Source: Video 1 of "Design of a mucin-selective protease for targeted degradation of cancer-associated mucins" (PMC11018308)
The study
The authors work with StcE, a bacterial protease that cuts mucins (heavily O-glycosylated cell-surface proteins), and test what removing mucins does to cells in culture and in mice.

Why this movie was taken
It is one of a pair, with and without 1 nM StcE, of human mammary epithelial MCF10A cells carrying a doxycycline-inducible MUC1 ectodomain (MUC1 without its cytoplasmic tail), which gives the cells a bulky surface coat. Cells were freshly seeded on standard tissue culture plates in complete medium with 200 ng/ml doxycycline, at 37 °C and 5% CO2. The caption and frames do not say whether this file is the StcE-treated or the untreated well, so the treatment is unsure. Single panel, label-free greyscale transmitted-light view from an IncuCyte, with no fluorescent marker. One image every 30 min for 18 h; clock at lower right. Scale bar 400 µm; field 1.75 × 1.29 mm.

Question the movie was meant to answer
How do the shape, attachment and number of MUC1-expressing cells on a standard culture plate change, if at all, over 18 h under this condition?

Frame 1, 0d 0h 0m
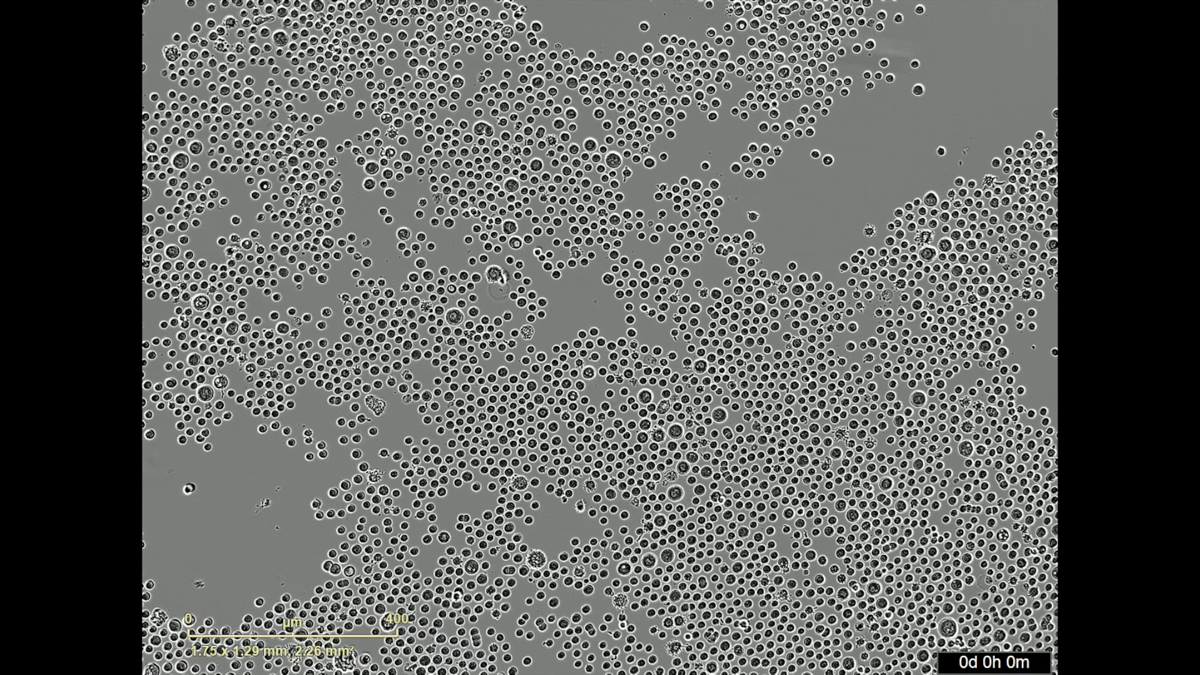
These are MCF10A cells, non-cancerous human mammary epithelial cells that normally settle, bind matrix proteins on the plastic through integrins, flatten by actin-driven spreading and join neighbours through E-cadherin into sheets. Here doxycycline drives expression of the MUC1 ectodomain, a long, stiff, heavily O-glycosylated and usually negatively charged protein. In other work, MUC1 stands up to ten times higher than typical surface proteins (PMC4649521) and integrins reach only about 20 nm (PMC5739539), so dense mucin coats hinder adhesion, although they can also cluster the integrins that do bind. Because this MUC1 lacks its cytoplasmic tail, effects should come mainly from the coat's bulk and charge rather than tail signalling. StcE would cut that coat away, so spreading tests whether it holds cells off the plate; whether this well received StcE is not labelled.

At the start, the cells have sedimented but not spread: almost all are separate spheres roughly 15–20 µm across, without visible lamellipodia or cell–cell sheets. They lie in crowded fields with fairly even gaps between many neighbours, which mucin repulsion could produce, but so could simple settling before junctions form. Freshly detached cells are round anyway, so shape cannot yet reveal the coat's effect. A few ragged, granular cells are probably damaged or dying, and the occasional much larger spheres may be polyploid or fused.

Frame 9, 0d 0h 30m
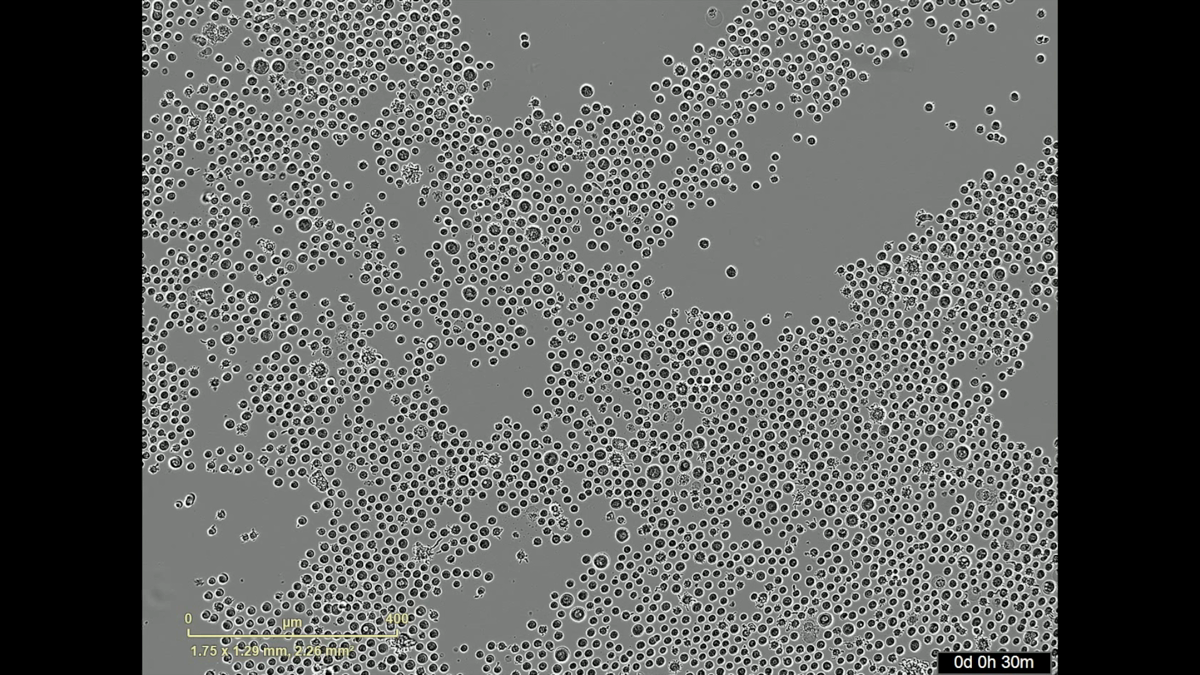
Most cells are still resting on the plastic without firm anchorage. In 30 minutes whole groups have moved and rearranged, widening some clearings and closing others, while the cells stay round and show no clear lamellipodia. Round cells rarely crawl this far together so soon, so medium flow or plate handling probably carried them. Any integrin–matrix bonds must be too few or too weak to resist that drag.

The moved cells still keep fairly even gaps and have not gathered into tight clumps. MUC1 coats repelling one another could do this, but missing E-cadherin contacts would look similar, and the bright optical halos exaggerate the gaps. More cells now have knobbly, granular outlines, probably from membrane blebbing, which can come before spreading or accompany damage. In the companion well of this pair, cells are also round, knobbly and carried about at 30 minutes, so neither the drift nor the poor grip yet reveals the coat's effect or the treatment.

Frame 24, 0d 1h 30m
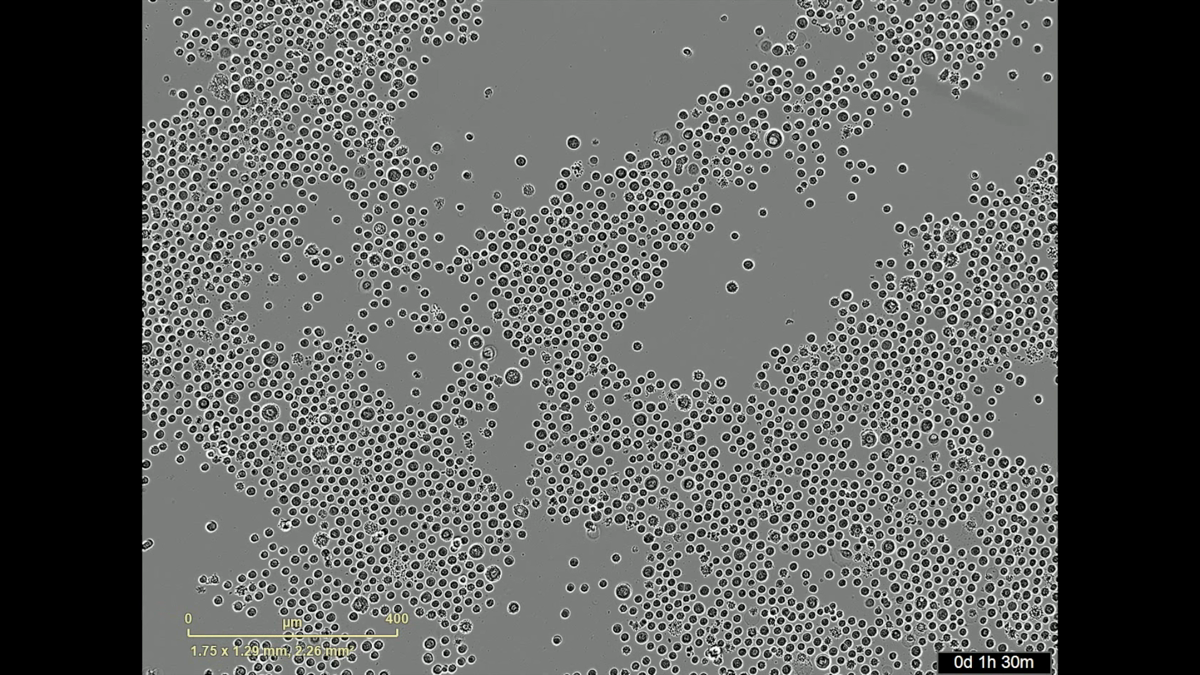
Nearly all the cells still have no lasting grip on the plastic. Over this hour they keep being carried across it, opening a gap between the left and central crowds and gathering the central cells into a compact raft. A rare few now hold: a large sphere in the right clearing stays put relative to fixed debris from 1 to 1.5 hours, and one cell in the left clearing has begun to lose its halo and push out a thin rim. Their integrins have probably bound enough matrix to start actin-driven spreading. Slow convection in the warming medium is a likely cause of the drift; handling is less so, because the IncuCyte moves its optics and not the plate.

The raft's cells pack evenly but remain separate spheres, which suggests shared drift without E-cadherin cohesion. MUC1 repulsion could maintain that spacing, but so could rounded cells simply touching. Knobbly outlines increase midway, then many cells look smoother again, so the earlier rise probably reflects transient blebbing or focus more than progressive damage.

The companion well has already diverged: at 1.5 hours most of its cells are flattening, while roughly four-fifths of the starting number of spheres remain here. Cells, medium and plastic are presumably alike, so this well's grip is unusually poor. That points toward an intact coat and probably no StcE, though neither well is labelled.

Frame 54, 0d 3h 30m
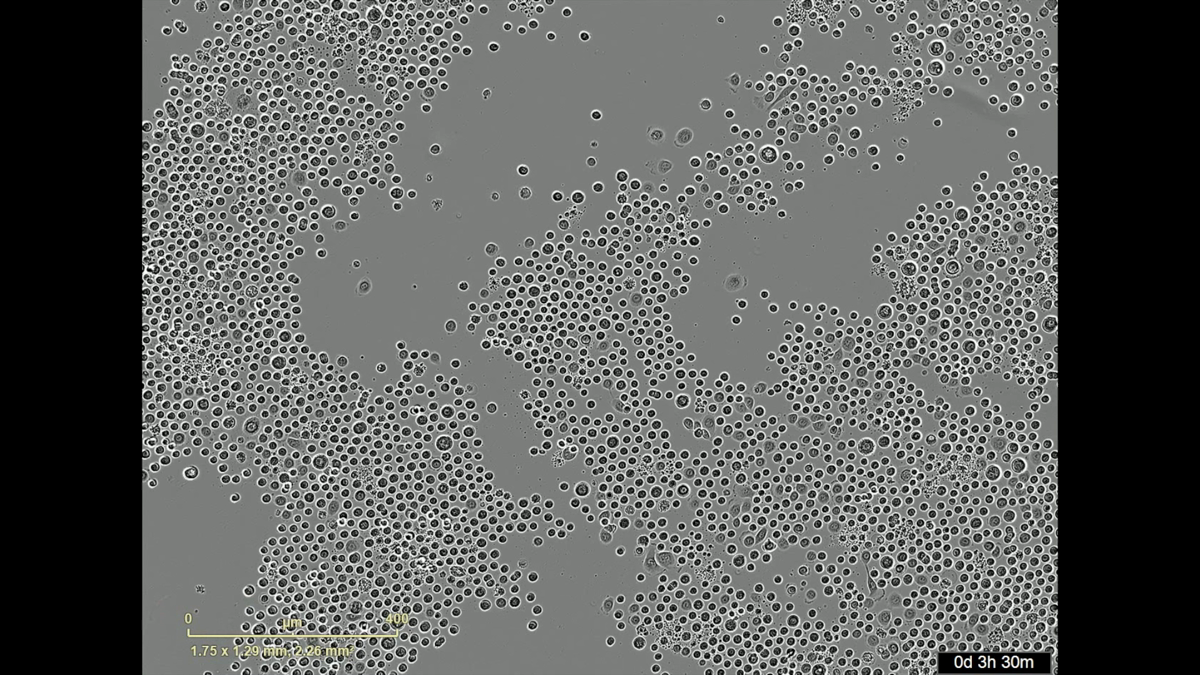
A minority of cells now grip the plate and begin to spread, while most remain loose spheres. From about 2 hours, scattered cells lose their bright halo as they flatten into thin discs, and by 3.5 hours a few are elongated or spindle-shaped. A flattened cell in the left clearing holds its position while the crowds around it shift, so its integrin bonds now probably resist drag and support actin-driven spreading. The large sphere that had held its place in the right clearing does the same: it grows a ruffled rim at 3 hours and is a broad, flat disc by 3.5.

The plastic and medium therefore permit adhesion; what differs is the cells. Uneven MUC1 induction could let thinly coated cells anchor first, but uneven recovery from detachment would look the same. Clusters of granular fragments also accumulate among the round cells, probably debris from dying cells swept together.

The companion well makes the lag plain: by 3.5 hours nearly all its cells are flat, with fewer than a tenth of its spheres left, against about two-thirds to three-quarters here. Slow recovery from seeding alone should not differ so much between paired wells, so a coat still in place, and no StcE, is the likelier reading.

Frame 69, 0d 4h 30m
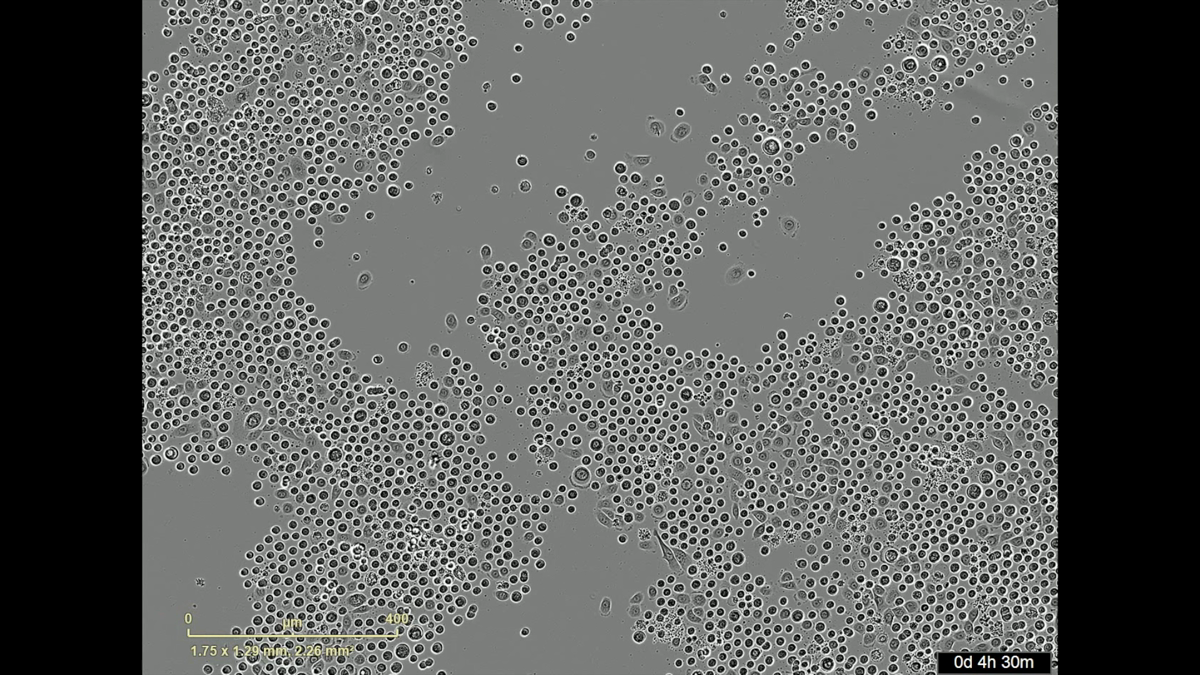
More cells are turning weak contact with the plastic into firm attachment and spreading, so the minority seen at 3.5 hours is growing one cell at a time. A cell at the edge of the central crowd shows the sequence: it keeps its place while round neighbours drift past, and changes from a sphere to a flat oval. Spreading can be quick once grip is won: in the upper part of the right clearing, a bright sphere present at 4 hours is probably the same cell that lies there as a ruffled, flat disc at 4.5. The earlier flattened cells in both clearings stay put. New flattened or spindle-shaped cells appear within the crowds, especially toward the right and in the lower part of the left crowd. Probably enough integrins have bound matrix in these cells for actin to push their edges outward.

Most cells are still round and mobile, and their drift narrows the gap between the left and central crowds. Spread cells close to one another form no continuous sheet. The slow step therefore seems to be the first firm contact, where a tall mucin coat should act, rather than the spreading that follows. In the companion well only about one in twenty starting spheres remains at this time although its crowds began similarly packed, so crowding explains the lag poorly; this well is probably the untreated one.

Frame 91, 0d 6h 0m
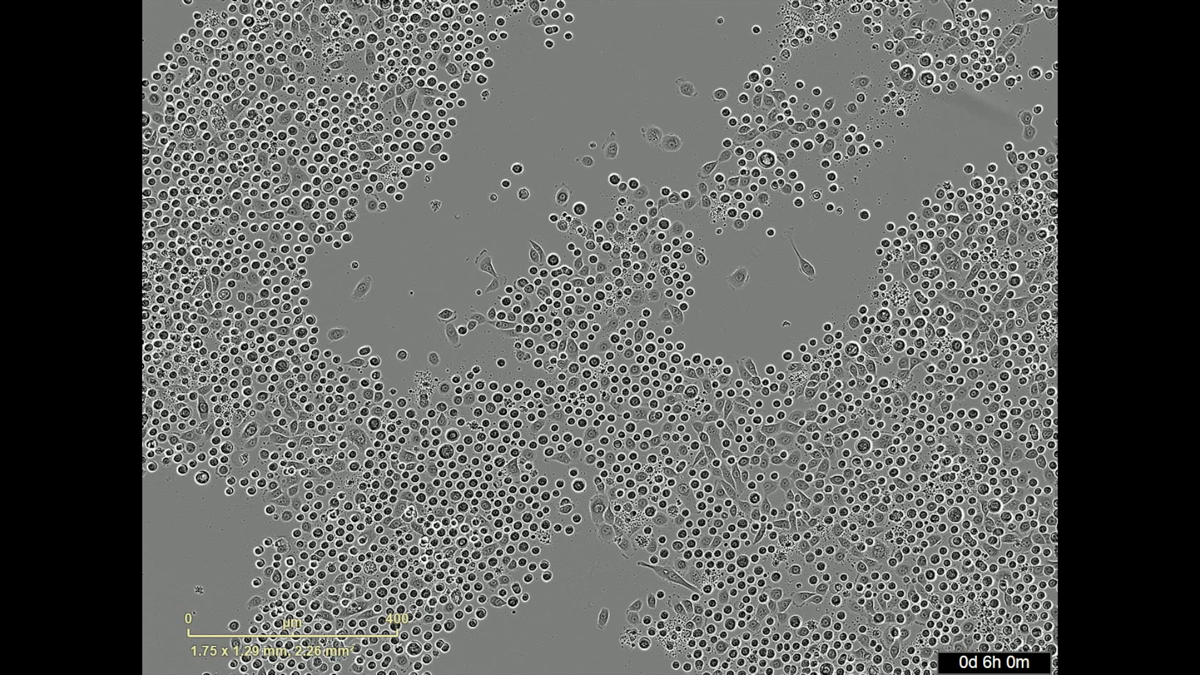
Attachment is now spreading through all the crowds, and some gripped cells are beginning to polarise and migrate. Since 4.5 hours many more spheres have lost their bright halos and become flat ovals, spindles or angular cells, most clearly among the right and lower-left crowds; round cells have fallen to a little over half of their starting number.

The cell that had flattened in the right clearing by 4.5 hours elongates, then moves its body about 75 µm toward the crowd below. A thin tail trails back to its old position, slowest to let go. Actin probably pushes the front while integrin bonds at the rear release late; passive drift would not leave such a tail. The older flat cell near it, anchored since early in the movie, keeps its place and only changes outline.

Round cells at the left edge of the central crowd still shift, leaving spread cells exposed there. Neighbouring spread cells touch in small patches but have not sealed into a sheet. A mucin coat in this probably untreated well therefore delays adhesion in these cells without preventing it, perhaps because their coats are thinner or because clustered integrins eventually win through it.

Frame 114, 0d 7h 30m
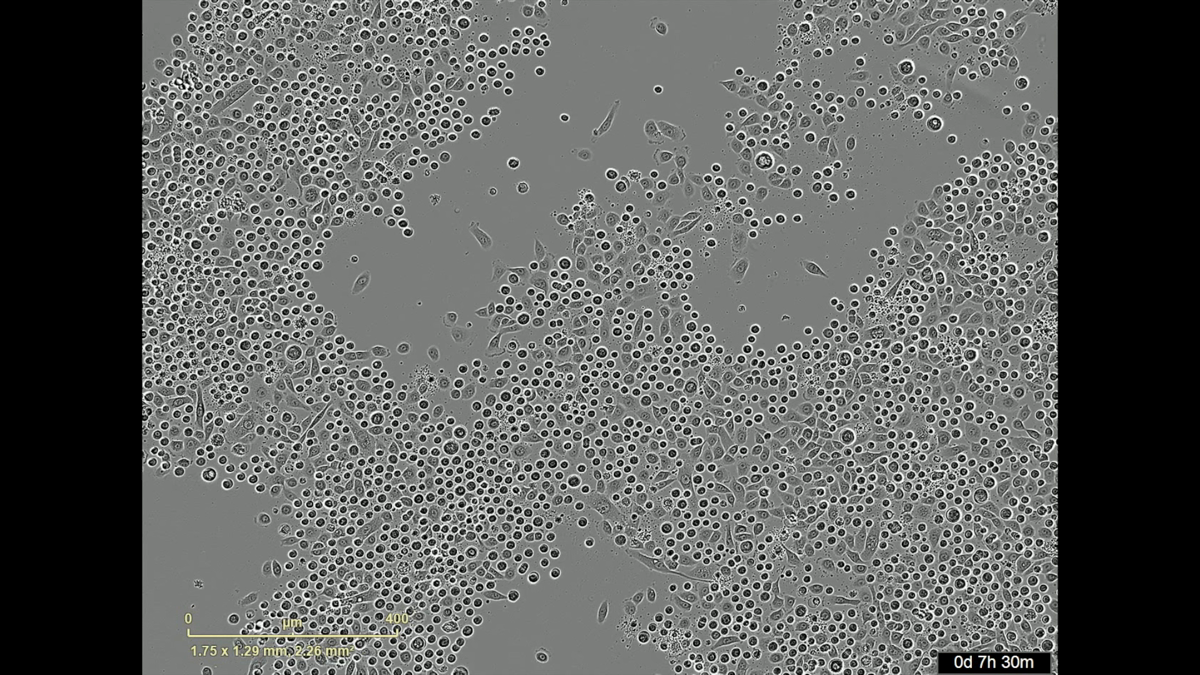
The attached cells keep increasing in number, and several now remodel their grip to move, while about half of the starting spheres remain round. In the right crowd, more spheres have flattened into polygonal cells that touch along parts of their edges. E-cadherin could be starting to join them, but crowding alone would also press them together, and round cells still interrupt any sheet.

The tailed cell in the right clearing supports the earlier reading of migration. Its trailing process shortens over the first hour and is then pulled into a compact, pointed body that hardly advances, probably through myosin contraction as rear adhesions release. A spread cell beside the central crowd does the same on a shorter path: it moves about 40 µm into the left clearing, still tethered to a neighbour by a thin tail at 6.5 hours, and has drawn the tail in by 7. Another cell in the upper clearing stretches into a spindle.

Round cells drift into the right clearing and out again past anchored cells, so weak adhesion persists. Uneven MUC1 coats, or uneven recovery from seeding, could produce this mixture. The companion well, by now almost wholly flat, argues that recovery alone is not the limit.

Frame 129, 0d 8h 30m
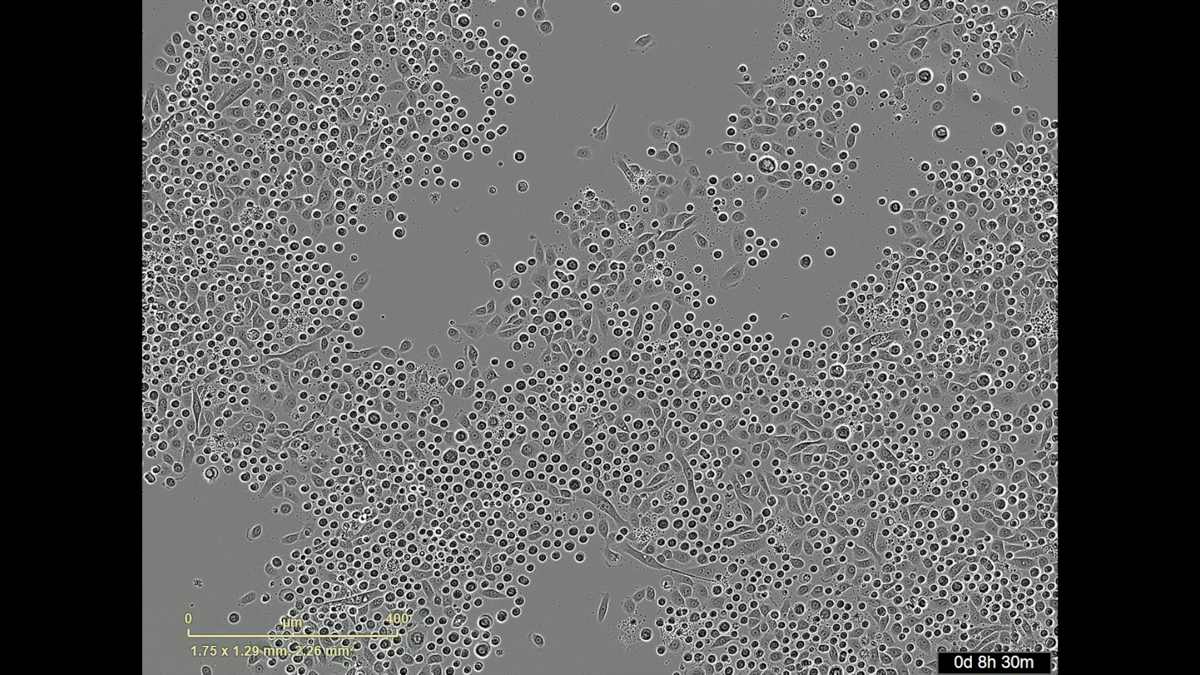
Attachment keeps advancing, but some anchored cells now give up their spread shape. The tailed migrator in the right clearing is replaced, at nearly the same spot, by a round, bright-haloed cell that stays there from 8 to 8.5 hours. Between 8 and 8.5 hours the spread cell that had crawled into the left clearing also gives way to a sphere in place, larger than most loose ones. Both have probably rounded up themselves, either to enter mitosis or because myosin contraction outpaced weak adhesions; no division is visible, and a drifting cell taking over is possible.

Elsewhere spread cells keep polarising: the spindle in the upper clearing draws its body together and leaves a thin tail, and long, flat cells now lie where the left and lower crowds meet. Round cells from the left crowd drift up to the anchored flat cell in the left clearing, which does not move, so grip still differs sharply between neighbours. Granular fragments gather at the lower-left margin, suggesting continuing death. Half the population having failed to grip by 8.5 hours, against almost none in the companion well, still fits an untreated coat best.

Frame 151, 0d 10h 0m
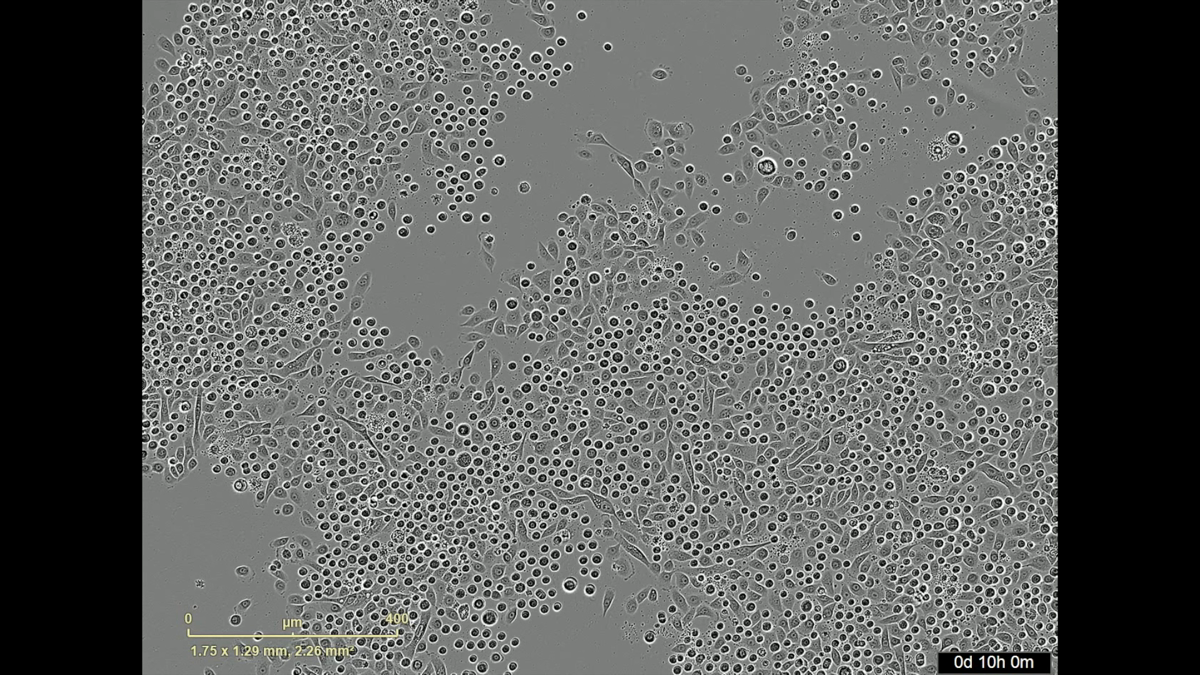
One of the cells that rounded up at 8–8.5 hours now very probably completes mitosis. In the right clearing, the sphere becomes two touching bodies by 9 hours and a stretched, spindle-like pair by 9.5 hours. At 10 hours an oval cell and a smaller, granular round cell lie apart nearby, as daughters that have separated. In the left clearing, the large sphere is replaced by 9.5 hours by two smaller touching bodies: one flattens with a ruffled edge and the other stays a bright sphere, lying on top of it at 10 hours. This could be a second division with one daughter failing to grip, or a loose sphere landing on the respreading cell.

Death is also caught directly. In the upper right, an intact large sphere at 9 hours turns granular by 9.5 and has broken into a cluster of fragments by 10.

Angular, elongated cells fill the junction of the left and lower crowds, but gains slow: the number of round cells hardly falls between 8.5 and 10 hours, at somewhat under half of its start. A large anchored cell at the junction stays put while round neighbours shuffle past, and spheres drift into the left clearing. Many cells are therefore still barely bound, as an uncut coat would predict.

